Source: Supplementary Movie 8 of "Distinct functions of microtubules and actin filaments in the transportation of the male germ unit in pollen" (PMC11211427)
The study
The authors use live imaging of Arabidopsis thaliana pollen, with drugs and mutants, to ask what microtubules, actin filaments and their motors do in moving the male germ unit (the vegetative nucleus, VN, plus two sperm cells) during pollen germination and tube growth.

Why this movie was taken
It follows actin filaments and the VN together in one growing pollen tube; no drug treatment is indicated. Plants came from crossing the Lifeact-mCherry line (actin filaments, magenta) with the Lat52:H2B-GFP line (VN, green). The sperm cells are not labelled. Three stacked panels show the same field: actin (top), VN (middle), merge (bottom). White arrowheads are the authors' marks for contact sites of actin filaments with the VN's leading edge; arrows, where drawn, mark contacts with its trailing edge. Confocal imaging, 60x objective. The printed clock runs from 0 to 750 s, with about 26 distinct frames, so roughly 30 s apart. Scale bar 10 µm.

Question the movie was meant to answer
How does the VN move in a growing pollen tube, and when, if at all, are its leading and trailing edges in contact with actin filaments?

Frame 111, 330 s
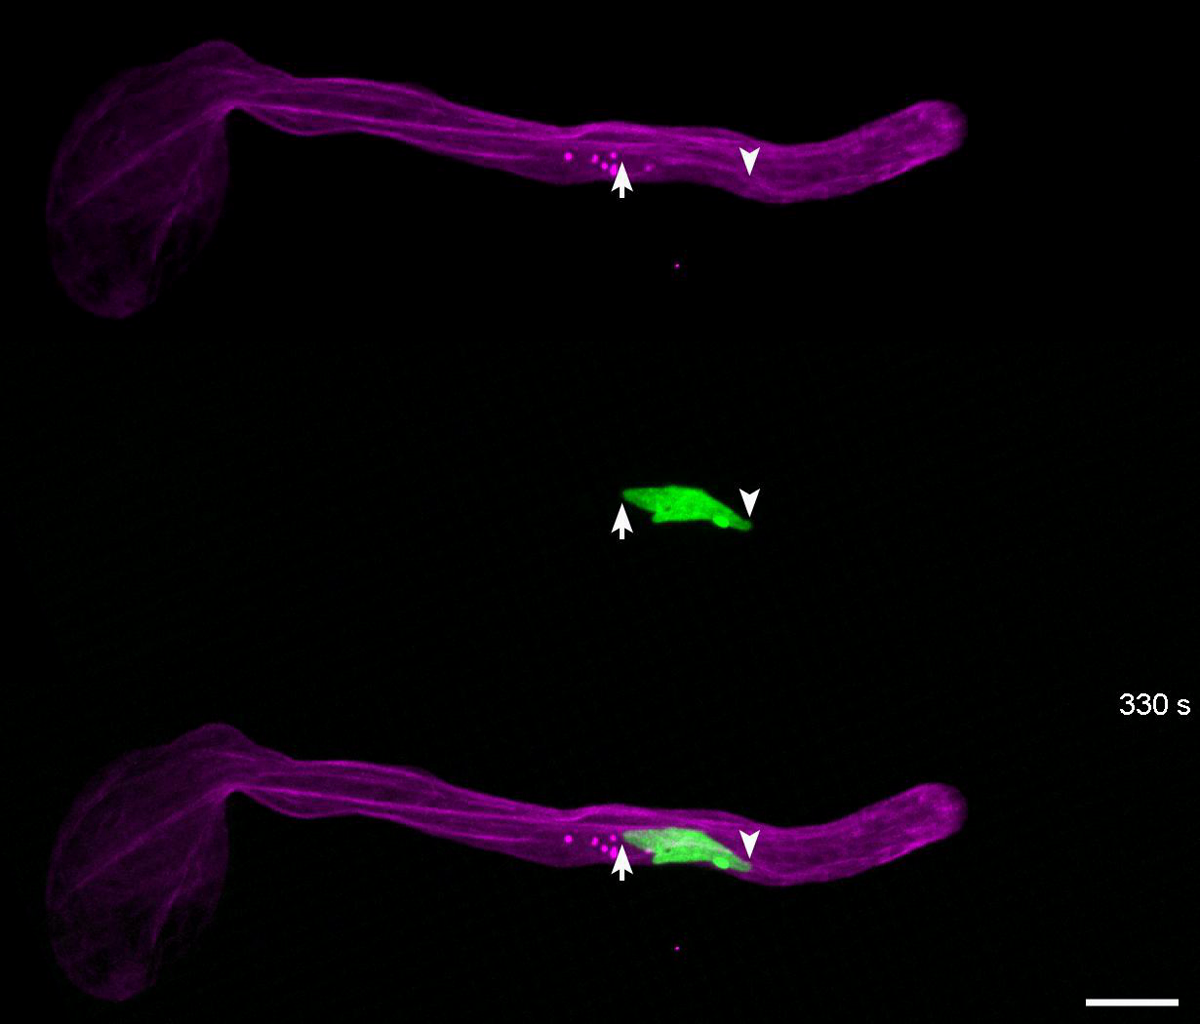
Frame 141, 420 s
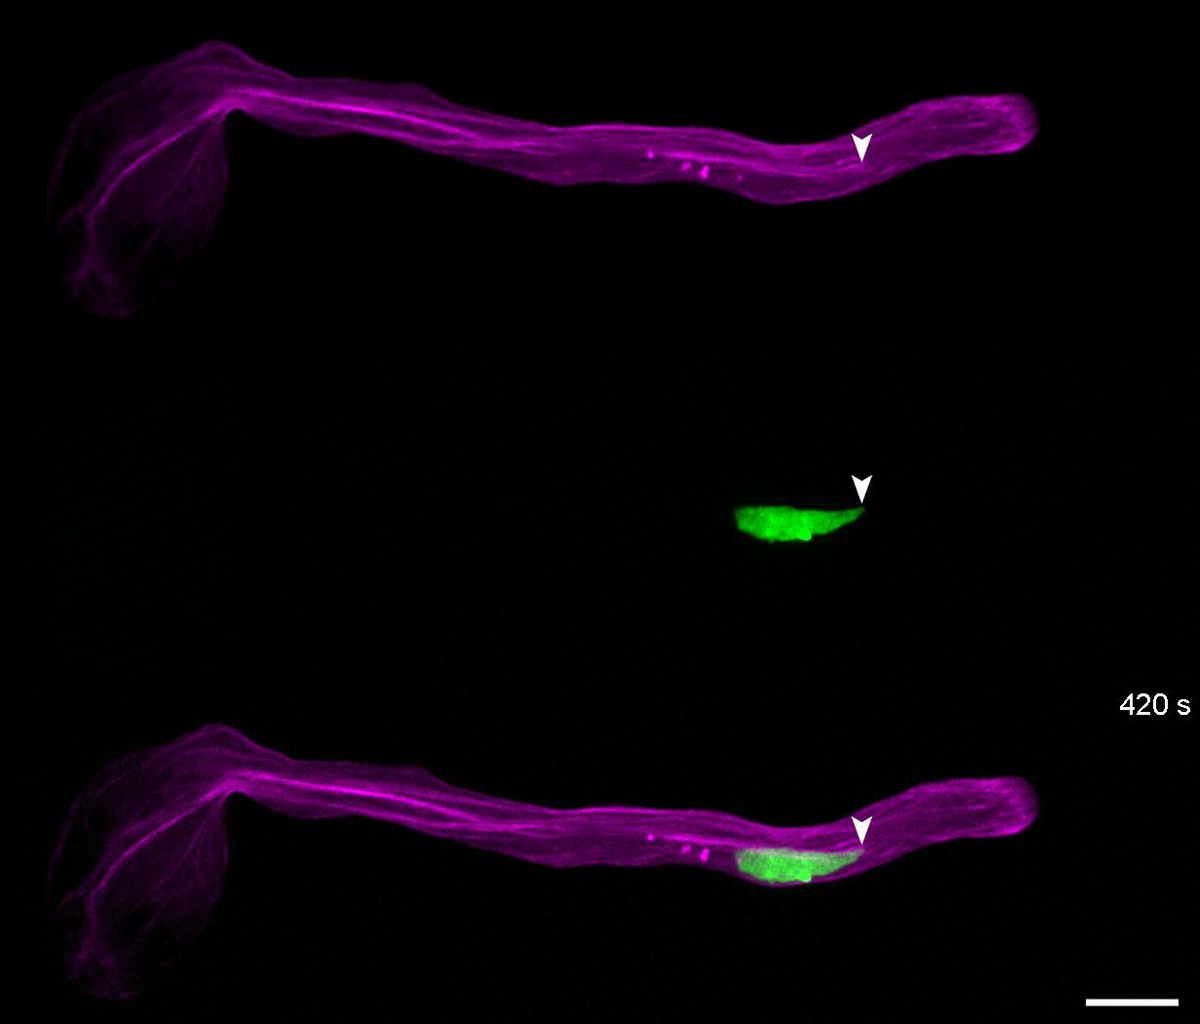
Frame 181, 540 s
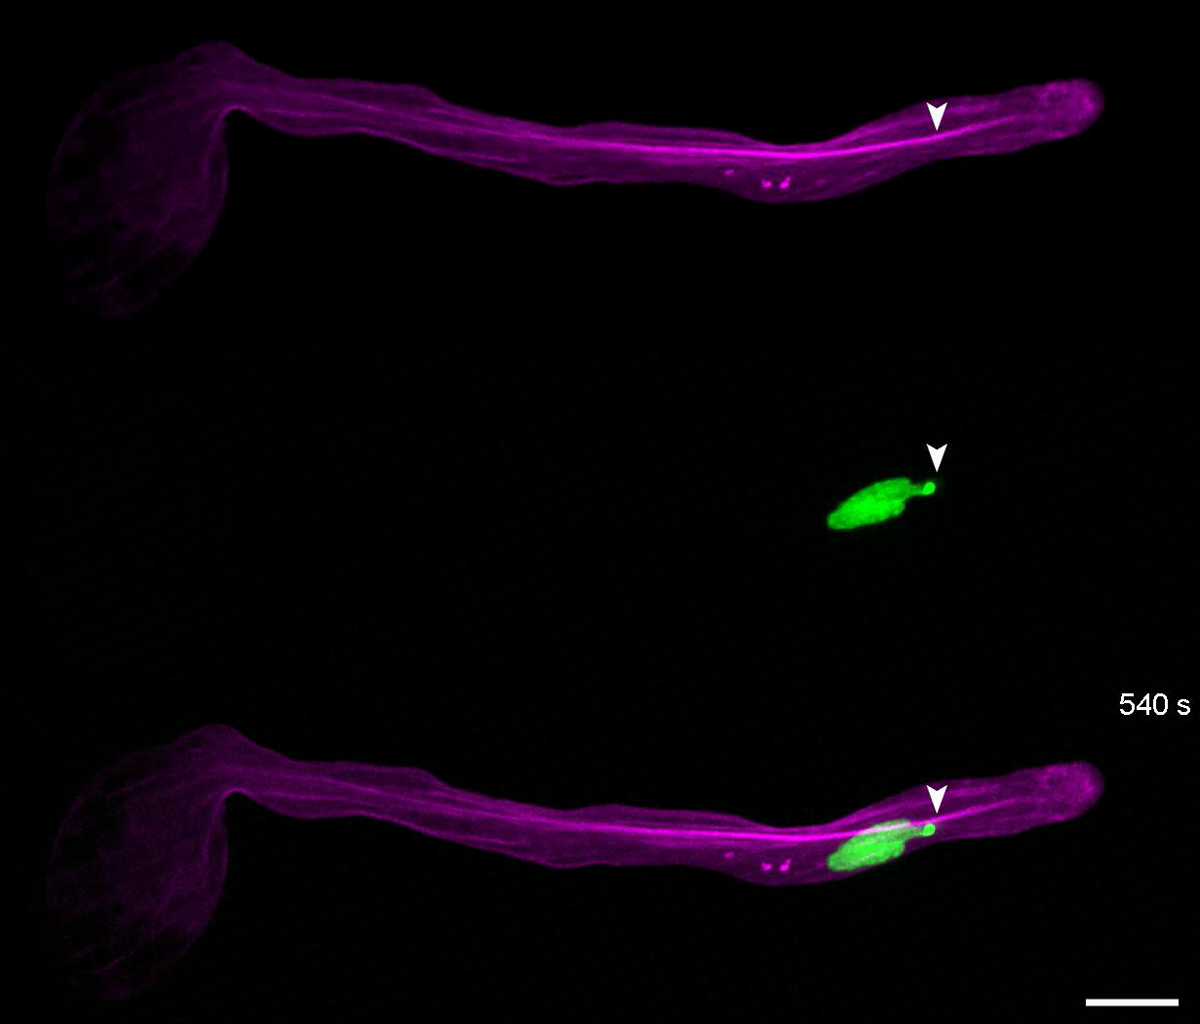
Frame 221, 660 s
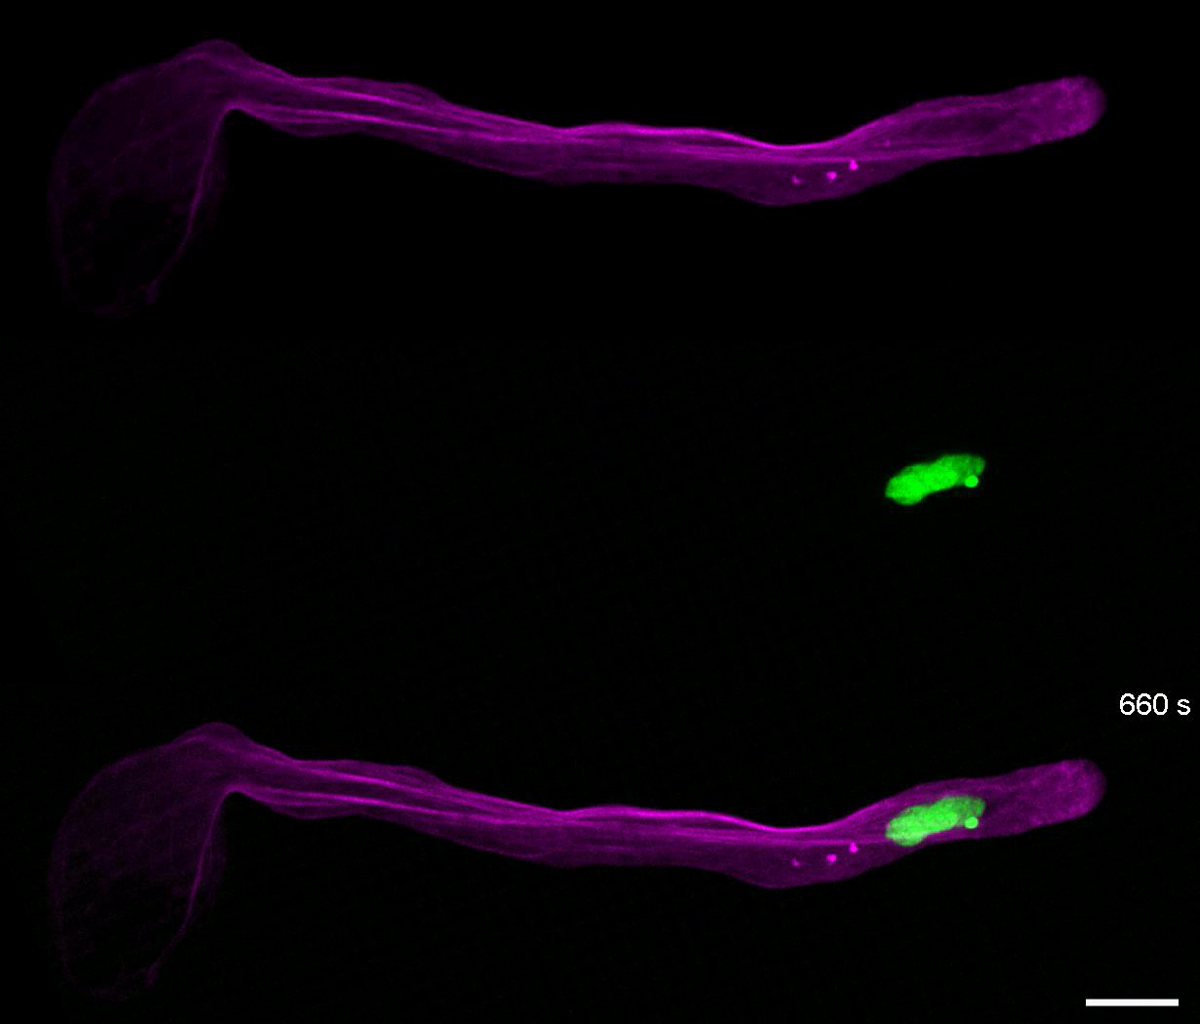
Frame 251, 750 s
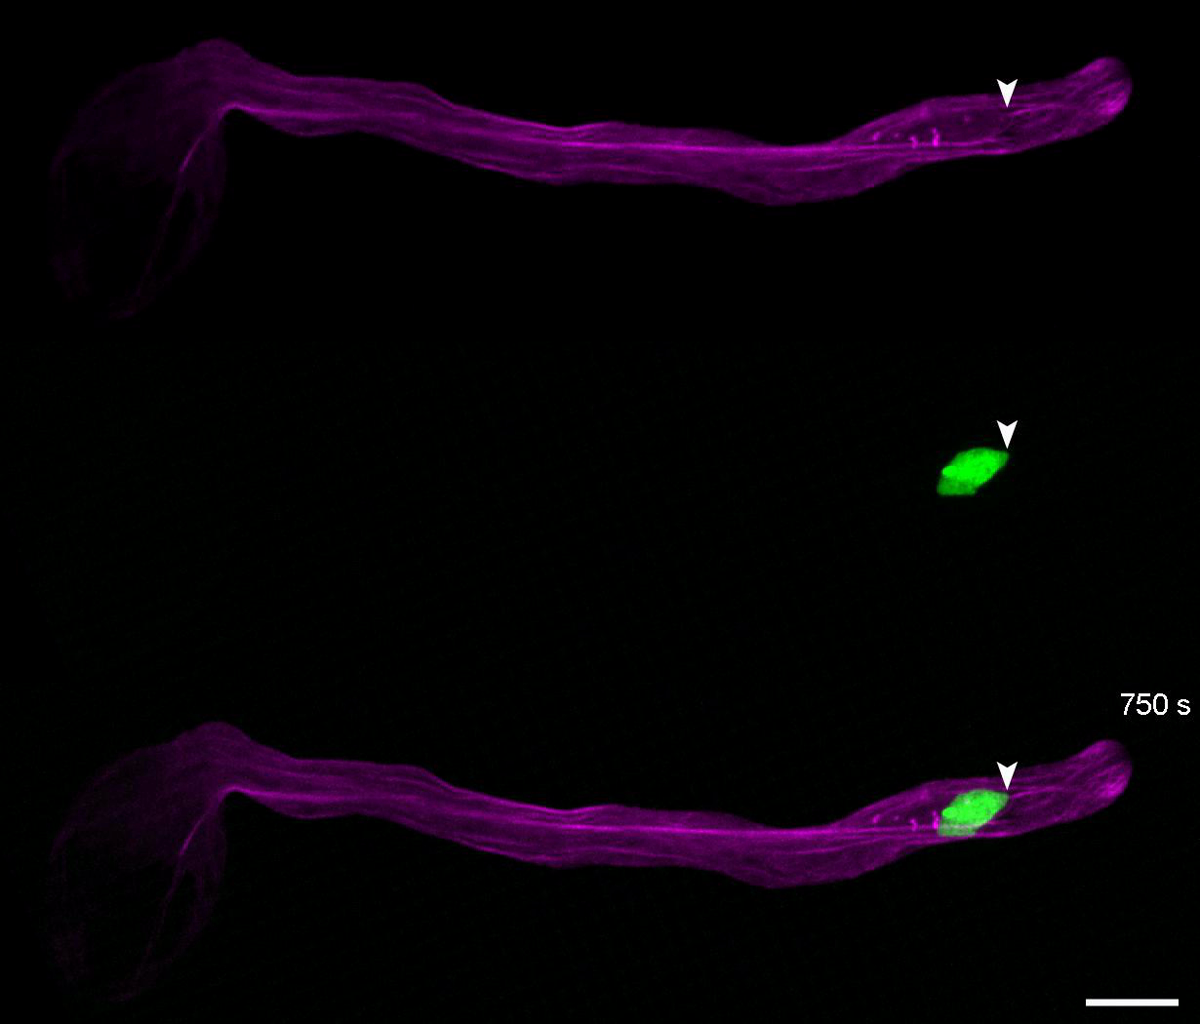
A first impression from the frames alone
Three Lifeact-positive bodies behave like a fixed-spacing train that copies the movements of the VN rear. Earlier notes called these bodies a loose group. Read off the close-ups from about 420 s, the three clearest keep nearly the same spacing (roughly 4 µm and 2 µm along the tube) through stalls, a slip and surges. From 540 to 750 s they travel roughly 16 µm in the same order. Between 540 and 690 s their steps nearly match the VN rear's: about 1 µm back, almost nothing, about 1.5 µm forward, about 6 µm forward, about 1 µm forward. They then close on the rear. Free organelles on separate actin tracks would be expected to spread out and swap order, especially during a 6 µm surge, so a shared scaffold linked to the male germ unit is a real possibility. The unlabelled sperm cells normally sit close to the VN, so the bodies may sit on or beside the sperm-cell envelope or its link to the VN. They could also be Lifeact-mCherry held in endomembrane or autophagic compartments. Their identity is a guess, and 30 s sampling makes it uncertain that each spot is the same body.

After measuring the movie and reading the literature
Bright beads ride behind a pollen nucleus
In one pollen tube, bright actin-probe spots just behind the vegetative nucleus keep their order and nearly fixed spacing for over 65 µm and largely follow its surges and stalls, but what they are and what carries them were not tested.

What could not be tested comes first. Nothing labels the sperm cells, no organelle marker is present, sampling is 30 s, and no second Lifeact-mCherry tube is available. Everything below is one tube.

In that tube a string of bright bodies follows the vegetative nucleus (VN). The reader described three from 420 s; the pixels confirm them and show that the string is present from about 60 s, with a cluster of several bodies early on and a dim lead body at the VN rear. From 60 to 750 s the bodies advance 65-67 µm, the VN rear 66 and the tip 42. Late spacings are 4.18±0.41 and 1.97±0.48 µm. By hand assignment, steps correlate at 0.98-0.99 between bodies and 0.83 with the VN rear, and not significantly with tip growth.

Hand assignment could flatter this, so I repeated it with raw detections. The pattern matches its successor in 23 of 23 intervals (mean 0.92; random positions 0.63), and its shift follows the VN step at r=0.81. Windows behind and ahead hold no comparable blobs.

Several results limit the claim. The automatic shift falls within 1.5 µm of the VN step in only 7 of 11 large surges, and has the same sign in only 1 of 2 back-steps. The match fades to 0.67 over 600 s as the string lengthens from about 6.5 to about 10 µm. The bodies also slide relative to the VN outline, closing to 0.3 µm at the end. A near-rigid train over minutes is seen; one of fixed length throughout is not.

Free organelles fit poorly: mean speed is about 0.09 µm/s, near the paper's VN speed and far below its vesicle speed. The likeliest account is that the bodies ride with the male germ unit, whose sperm cells lie directly behind the VN in the authors' two-colour tubes. That step is inference, and I found no sperm-shaped shadow. Wake trapping, or a trailing strand other than the sperm cells, remains possible.

Identity is open. Vacuoles surround sperm cells in early tricellular pollen, but are not prevalent there in mature pollen, which weakens my first guess. The mCherry-MBD tube shows no train by eye, but my detector found only 31 of 112 injected blobs there, so that is not evidence of absence.

Supplementary Fig. 7 shows the dots; neither its legend nor the text I read mentions them. Co-movement of the germ unit is known. What is left as new is one case of probe-bright bodies moving with it. A sperm-membrane marker with organelle markers at 1-2 s, and free mCherry, would settle carrier and identity.

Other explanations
1. Independent organelles on separate actin tracks. Predicts dispersal and swaps. Against: order kept, inter-body step SD 0.3-0.4 µm, match 0.92 against 0.63 for random positions. 4%.

2. Unattached bodies in the VN's wake or in a slow zone of cytoplasm. For: 30 s sampling could hide exchange; VN-specific coupling is looser; the string lengthens. Against: near-rigid short-term spacing; no comparable blobs behind or ahead. 16%.

3. A strand, vacuole or other single body trailing the VN, not the sperm cells, carries the spots. Same kinematics; not separable without a sperm marker. About 25%.

4. Artefact of repeats, arrows or bleed-through. Repeats removed, arrows masked, green near zero at T and B. Under 2%.

5. mCherry accumulation rather than actin. Concerns identity only; plausible, not tested.

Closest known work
Nearest by motion: PMC11211427 (source, opened): VN and sperm cells move as a unit with pauses and back-steps. Left as new: probe-bright bodies strung behind the VN moving with it.

Nearest by structure: PMC7782417 (opened by keyword): vacuoles surround sperm cells in early tricellular Arabidopsis pollen, but neither vacuoles nor lipid bodies are prevalent around them in mature pollen. Fixed grains, not tubes; it weakens the vacuole reading.

PMC9909283 (opened by keyword): membrane envelope around both sperm cells with a tail to the VN, stable during tube growth. Possible scaffold; no beads in the passages read.

PMC11828830 (opened by keyword): a cytoplasmic projection links sperm cell and VN in tubes; few organelles and vesicles in sperm cells. No tracking.

PMC7921805 (abstract and passages): saltatory sperm-cell transport; same kinematics, other label.

PMC10346980 (abstract only): actomyosin-driven lipid droplets; a contrast.

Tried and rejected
Sperm-cell shadow in registered median image: none clear. Lead or lag against the VN: none resolvable at 30 s. Tip growth as driver: r=0.22. Blobs behind or ahead: 0 per frame at the same threshold. Green bleed-through: rejected for T and B; L overlaps VN green in many frames, C in the last. Movie 3 as negative control: withdrawn as a measurement because only 31 of 112 injected blobs were recovered. Vacuoles as leading identity: downgraded after opening PMC7782417. Movies 2 and 5 not opened (limit of five).

